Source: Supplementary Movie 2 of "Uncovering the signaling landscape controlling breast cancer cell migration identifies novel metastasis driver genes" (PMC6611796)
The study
The authors use an imaging-based RNAi screen in two human triple-negative breast cancer cell lines, Hs578T and MDA-MB-231, to look for genes that affect cell migration. The screen uses the phagokinetic track assay: cells are seeded on fibronectin with a thin layer of small latex beads, which cells can take up, and the shape and area of bead-free ground around each cell are measured.

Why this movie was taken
It is a live view of the assay itself, with Hs578T cells; the companion movie shows MDA-MB-231. No knockdown or drug is mentioned for this movie. The images are greyscale with no colour marker listed; the paper describes transmitted light for imaging this assay. 10x objective, 2x2 stitched fields shown as one picture, so seams between the four tiles are not biological. 4 min per frame, 149 frames, about 9.9 h if every frame was kept. No clock or scale bar is visible in the frames supplied.

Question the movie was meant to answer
How do individual Hs578T cells behave on the bead layer over time, and what happens to the beads around them?

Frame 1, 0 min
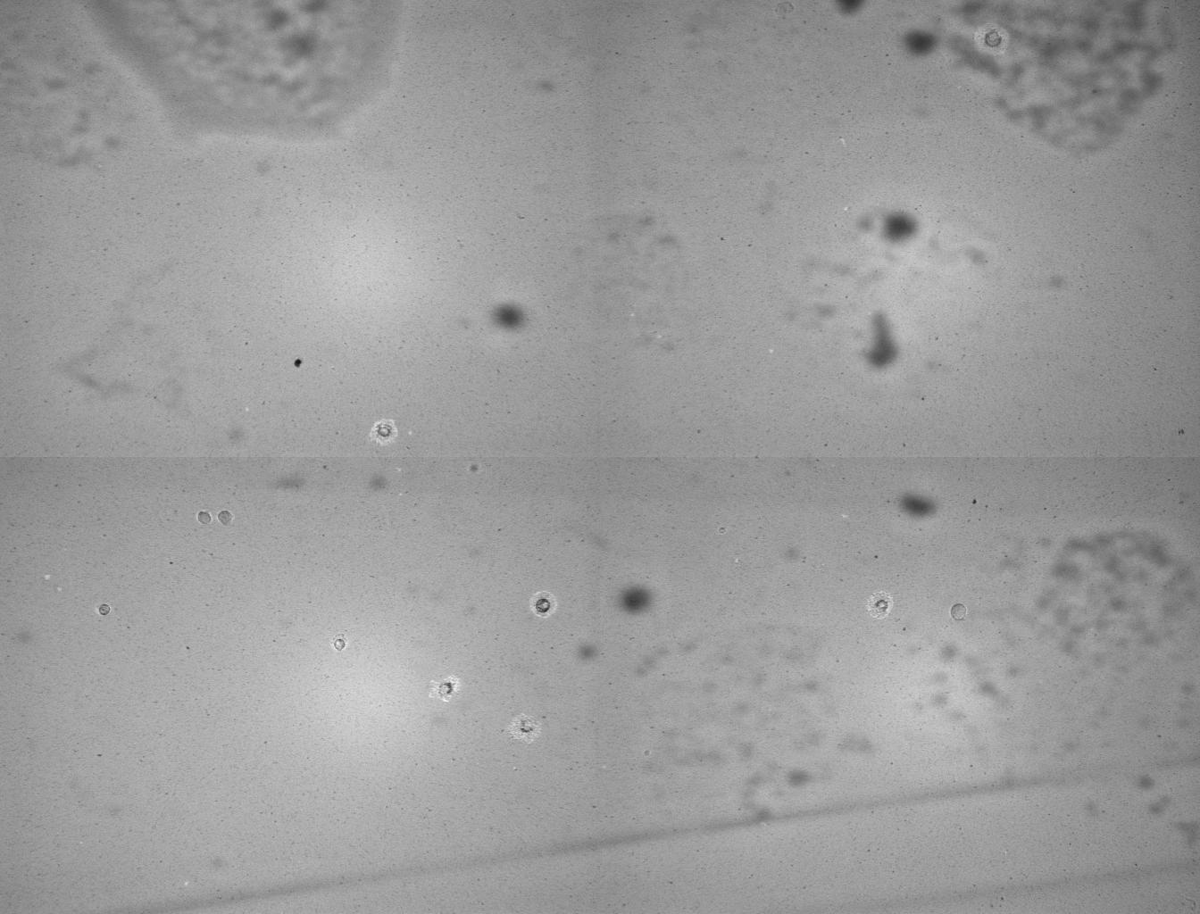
Hs578T cells, mesenchymal-like triple-negative breast cancer cells, are sitting sparsely on fibronectin carpeted with latex beads too small to resolve clearly here. In such cells, integrins grip fibronectin, actin polymerisation drives protrusions forward, and actomyosin contraction pulls the rear along. Beads touched by the cell surface can be dragged inward, carried on the cell or engulfed, so a moving cell should leave bare ground recording its path. The assay reads that record: a wide round clearing means local probing, a long track means sustained directional travel. With no knockdown mentioned, this movie probably shows baseline behaviour.

The population is just beginning, and the cells are out of step. Several, including the neighbouring pair, are still compact and smooth-edged with little or no bright surround, as expected of cells not yet firmly spread. Others have a dark centre inside a bright, ragged collar, probably where spreading margins have begun stripping beads and gathering them toward the cell body; the collar may combine cleared ground, thin lamella and optical halo. Collars remain local and no long tracks are visible, so clearing seems to have started before sustained migration. The large blurred patches lie out of focus and should not be read as cells or tracks.

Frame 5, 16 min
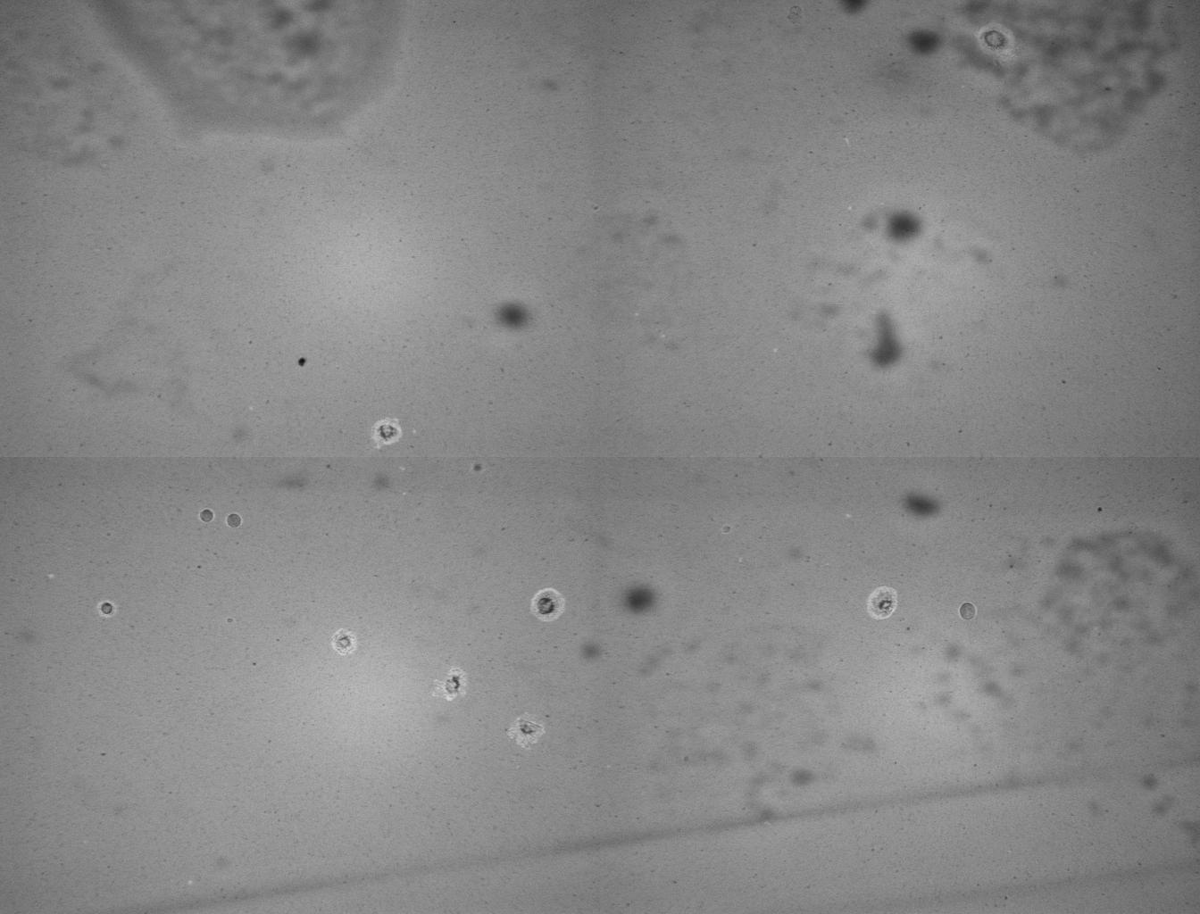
The Hs578T cells are mainly spreading in place, each at its own stage. Cells that already had collars widen them on most sides. The small compact cell beside the pair gains its first bright rim, and the next cell toward the centre goes from a faint edge to a clear collar. This fits integrin contacts engaging fibronectin while actin pushes the margin outward in nearly every direction, before a front and rear are set. Two collars have become rounder and more even, so the clearing still looks like radial probing. Whether the beads there are engulfed or only dragged inward cannot be resolved.

The still-smooth cells behave differently. One of the pair slides away from its neighbour, and the lone smooth cell near the collared one also shifts, leaving no bare ground. Both move the same way as specks drifting in the medium, so these cells are probably loosely attached and carried passively rather than crawling. No collared cell has yet drawn out a track.

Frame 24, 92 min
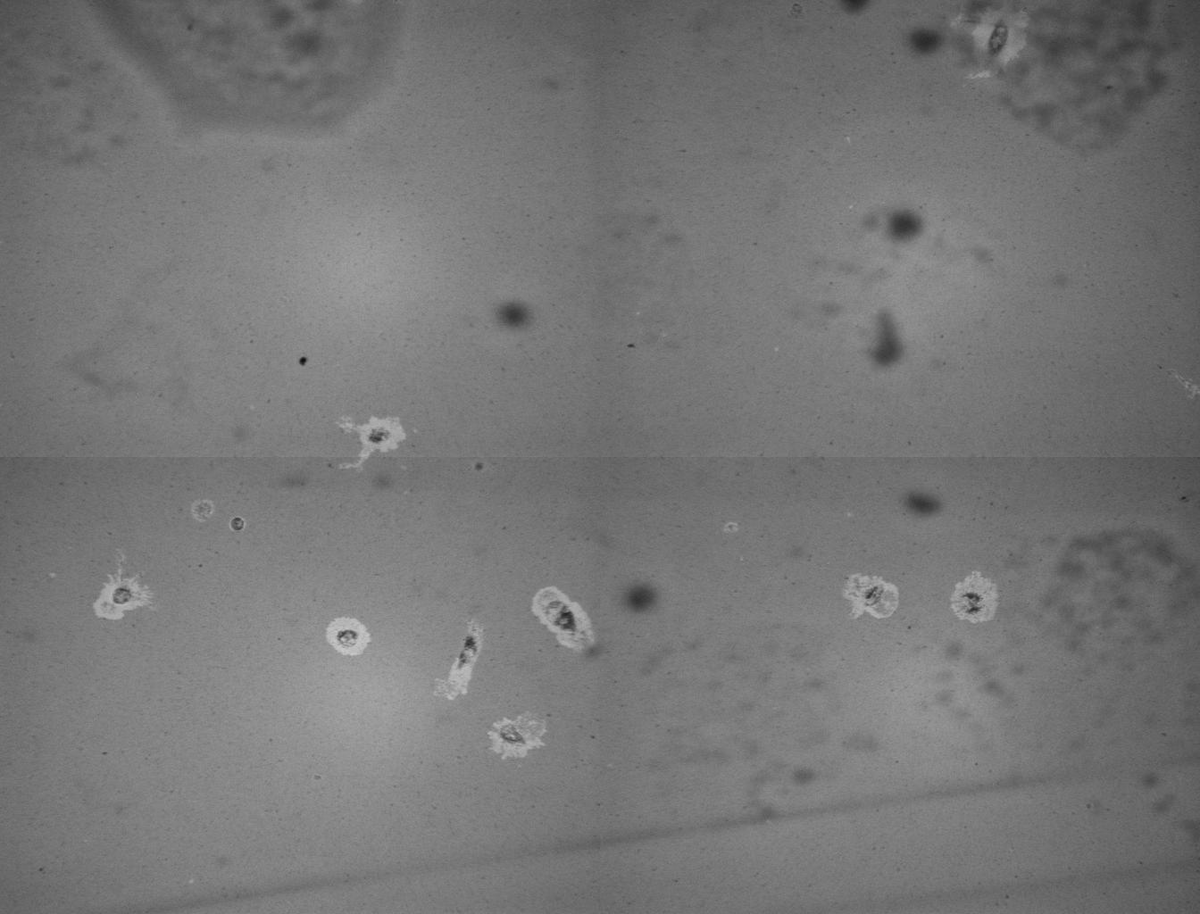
The Hs578T cells are shifting from radial spreading to polarised movement, though not together. One cell in the central group has become elongated and crawled steadily along one axis, leaving the first short track. Its neighbour nearest the centre has moved off its original clearing and opened an overlapping one. The leftmost cell, the lowest central cell and the left member of the right-hand couple have also crept off their starting spots by about one rounded-cell width. Cleared ground persists after these bodies leave, so the collars are not just optical halo. Probably actin growth now dominates at one edge while myosin retracts the opposite side.

Others explore without travelling far. The cell above the central group clears two branching arms to one side while its body barely shifts, consistent with long protrusions reaching out and dragging beads back. Another cell only widens its round collar.

The lone smooth cell begins clearing between 40 and 56 min, then quickly builds a broad collar, supporting delayed attachment rather than death. One of the pair gains a ragged, faint rim by 80 min; its partner is still compact. The dark granules near cell bodies may be gathered beads, but uptake remains unresolved.

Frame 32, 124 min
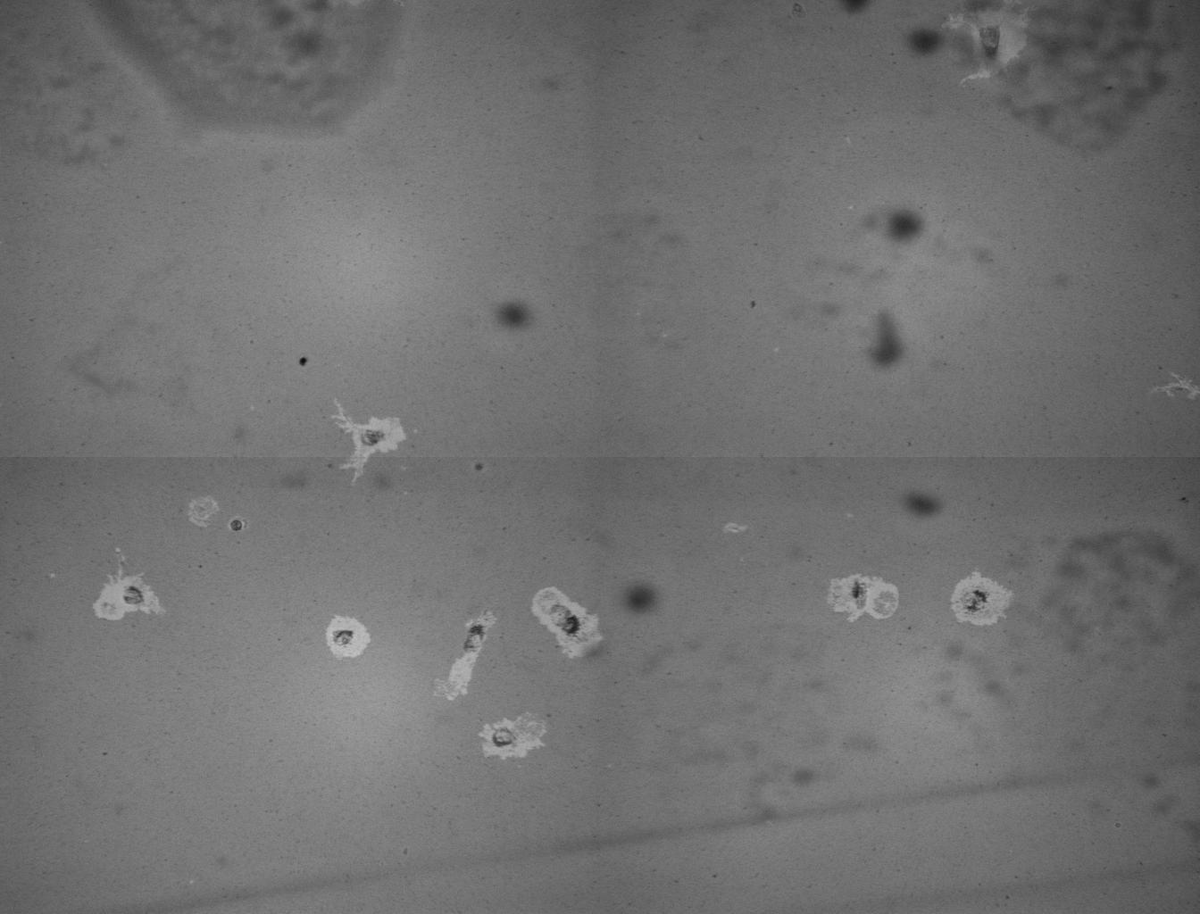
The Hs578T cells that have broken symmetry keep going the same way, and the ground behind them stays bare. The elongated cell keeps crawling along its axis, lengthening the track behind it. The lowest cell of the central group, the leftmost cell and the left member of the right-hand couple move farther off-centre, clearing fresh ground ahead. This fits one protruding edge becoming dominant while adhesions release behind, although those molecules are not visible here.

Some vacated clearings hold a faint grainy disc about the size of a cell body. These may be beads trapped under the cell when it landed, suggesting that the active margin does most of the stripping.

Protruding and travelling remain separable: the cell above the central group lengthens its two arms with little body movement, and the edge cell on the far side sends thin branches into the beads. The round-collared cell stays put. The compact cell pushes out one large pale bleb on a short neck from 96 min, which swings around its side and is drawn back by 120 min. Probably pressure lifts membrane off the actin cortex of a cell not yet anchored; the two parts are unequal and merge again, so this is not division.

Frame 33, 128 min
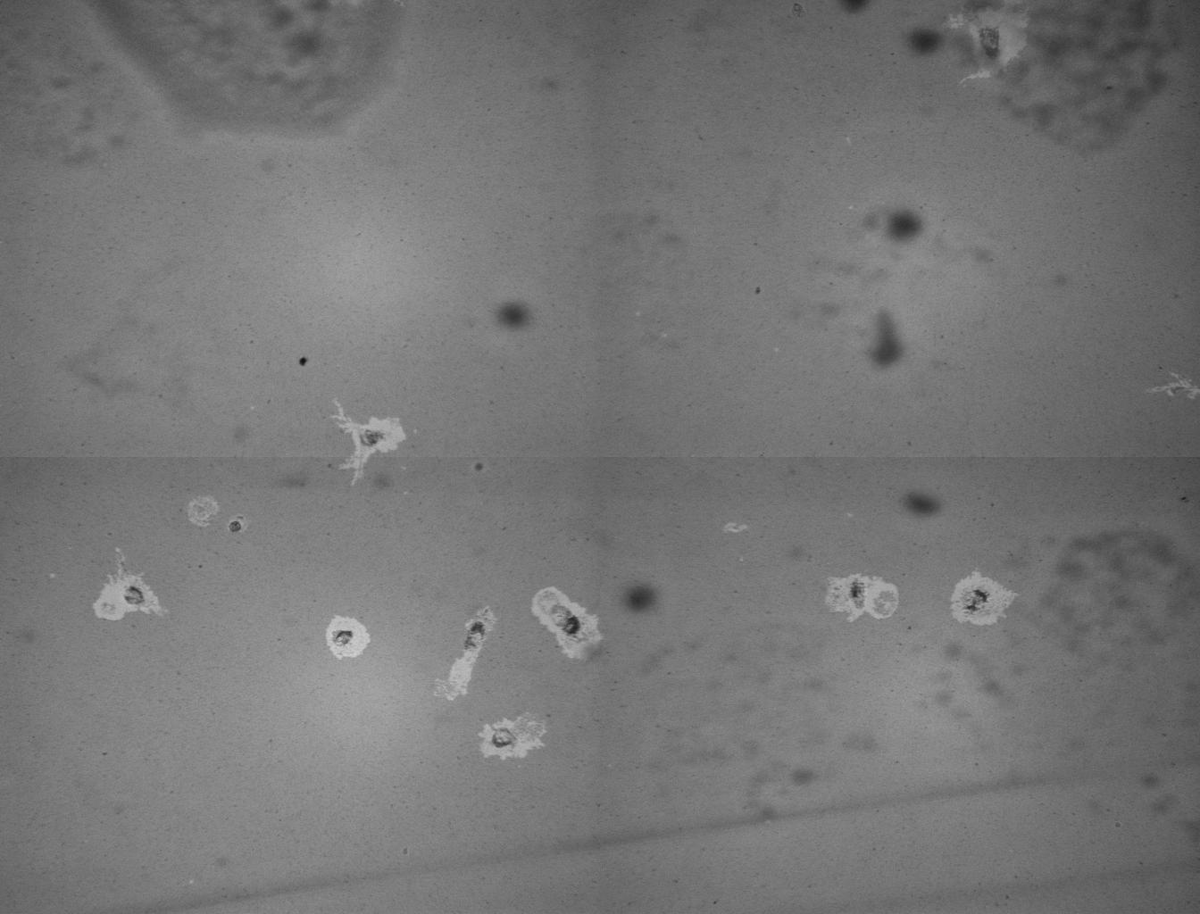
The Hs578T cells mostly hold their state over these four minutes, and the small changes lie at their margins rather than in their bodies. The elongated cell pushes its leading tip slightly farther into the beads while its body creeps along the same axis. The leftmost cell extends the pointed side of its clearing, the rightmost collared cell opens a small new point, and the edge cell's thin branch lengthens. This fits local actin-driven protrusion probing and stripping beads before contraction moves the body, so edges advance in minutes while displacement takes longer.

The round-collared cell does not widen, and the two-armed cell keeps its arms without travelling along either, perhaps because opposing adhesions balance.

The compact cell still clears almost nothing beyond a faint crescent on one side, with a small dark speck at that margin, possibly bleb membrane or attached debris. The ragged ring nearby is its partner: the smooth body turned into this ring in place and no cell left it, so it is probably a flattened cell whose thin body gives little contrast.

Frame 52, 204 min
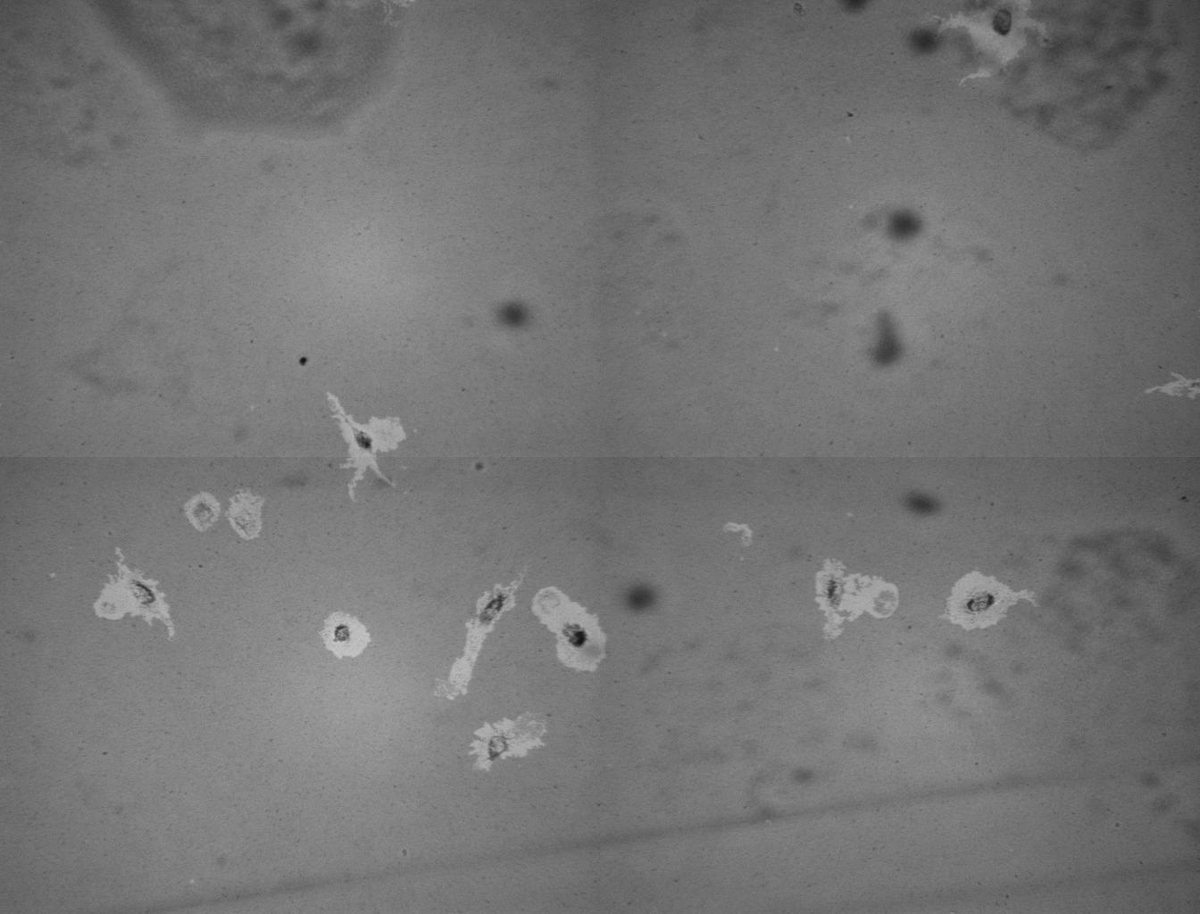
The compact cell of the pair finally spreads: its rim begins widening by 140 min, forms a ring by 168 min and becomes a broad clearing with a ragged edge by 204 min. Delayed integrin engagement, followed by actin-driven spreading, probably explains this. Its partner's ring sharpens around a darker centre, as expected of a slowly spreading cell.

Cells already polarised diverge. The elongated cell advances steadily behind a thin leading spike, lengthening its track. The left member of the right-hand couple crawls away from its old clearing with a front broad across its path, consistent with a wide lamella. The two-armed cell adds a third arm as its body moves to where the arms meet, perhaps held by competing adhesions. The rightmost collared cell sends out a long process while its body stays put.

The round-collared cell still has not polarised. Bare ground persists throughout, so these differences accumulate as distinct track shapes.

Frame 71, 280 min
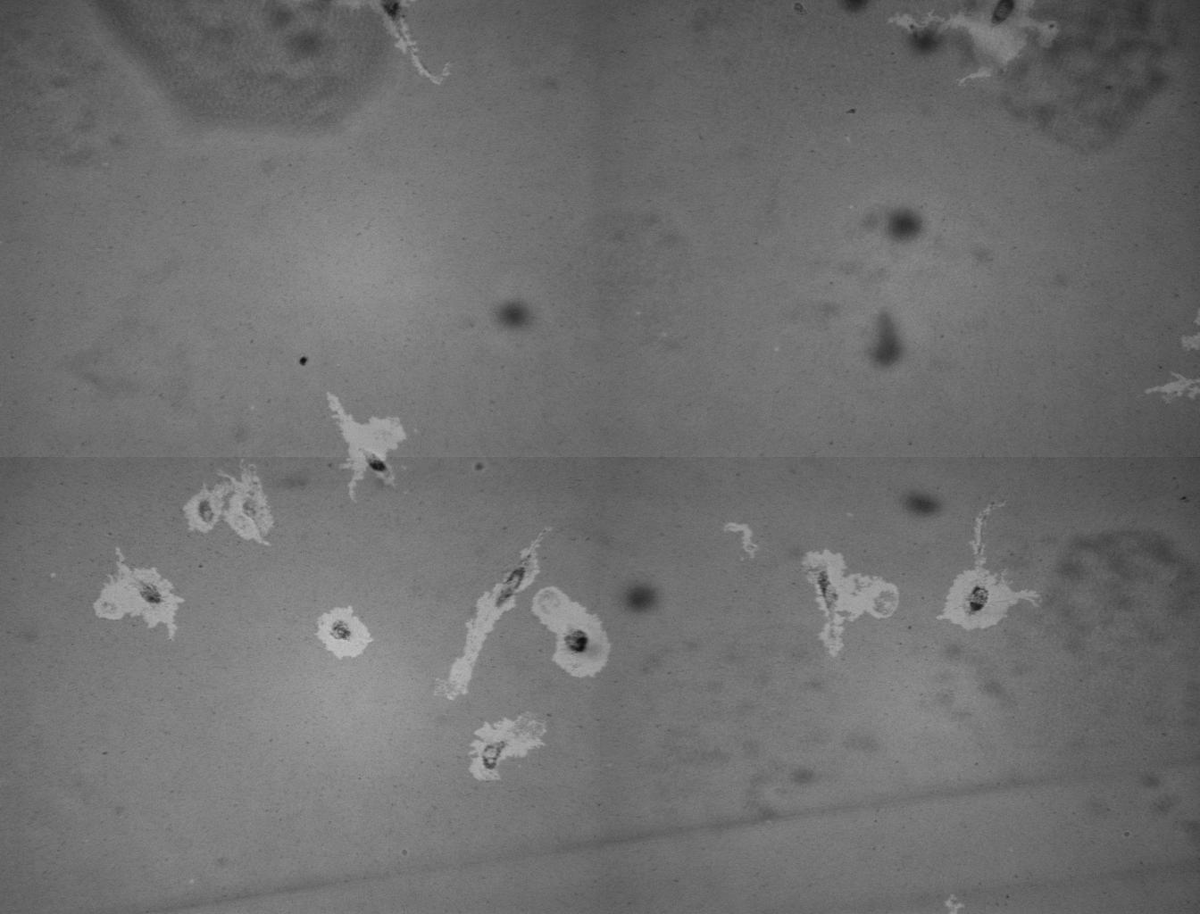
The Hs578T cells now show protrusion setting direction before the body moves. The armed cell breaks its stalemate: its body leaves the junction from about 216 min, slides toward one lower arm and by 256 min lies stretched along it. Probably adhesions there held while the others released. Its vacated arms stay bare, so arm-shaped clearings, which I read partly as persisting protrusions, may be only a record of past probing.

The rightmost collared cell clears a second long, thin branch, plain by 256 min and still growing, and its body turns to align with it without leaving the collar. Actin-driven extension, with contraction reorienting the body, would fit. The elongated cell keeps advancing behind its spike.

The late-spreading member of the pair has already lost its round outline, branching one way and forming a point the other, and its clearing merges with its partner's by 280 min. Shared ground like this would blur single-cell track measurements. The round-collared cell roughens its edge but still goes nowhere.

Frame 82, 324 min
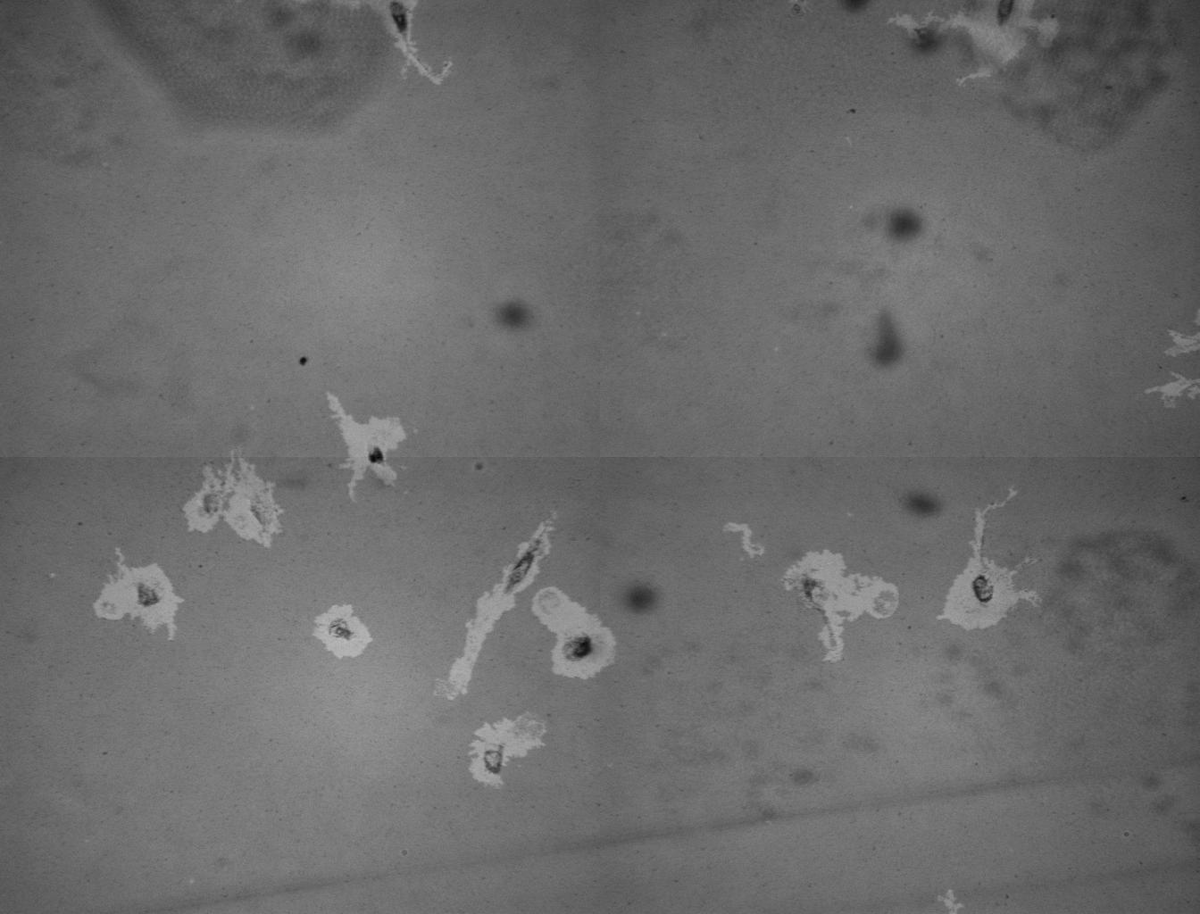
The Hs578T cells keep revising direction, so early polarity is not commitment. The armed cell backs out of the arm it had entered: it lies stretched there until about 308 min, then shortens and by 324 min is compact and darker, close to the junction. Leaving the junction was therefore a temporary excursion. Release of its adhesions there with actomyosin contraction is likely; early mitotic rounding is possible, but no division is visible.

The left member of the right-hand couple turns sideways, opening a broad front across its former axis, probably as a new lamella takes over. Its lower arm is not yet given up: from about 300 min a thin dark strand runs from the body down that arm, probably a stretched process still held by old adhesions. The rightmost collared cell, in contrast, extends its long branch and its body begins edging toward the base, supporting protrusion before displacement. The elongated cell advances while the ground beside its thin spike is cleared wider, as if lamella fills in behind the probe.

The pair clear a ragged fan together, further merging their records. The round-collared cell barely shifts.

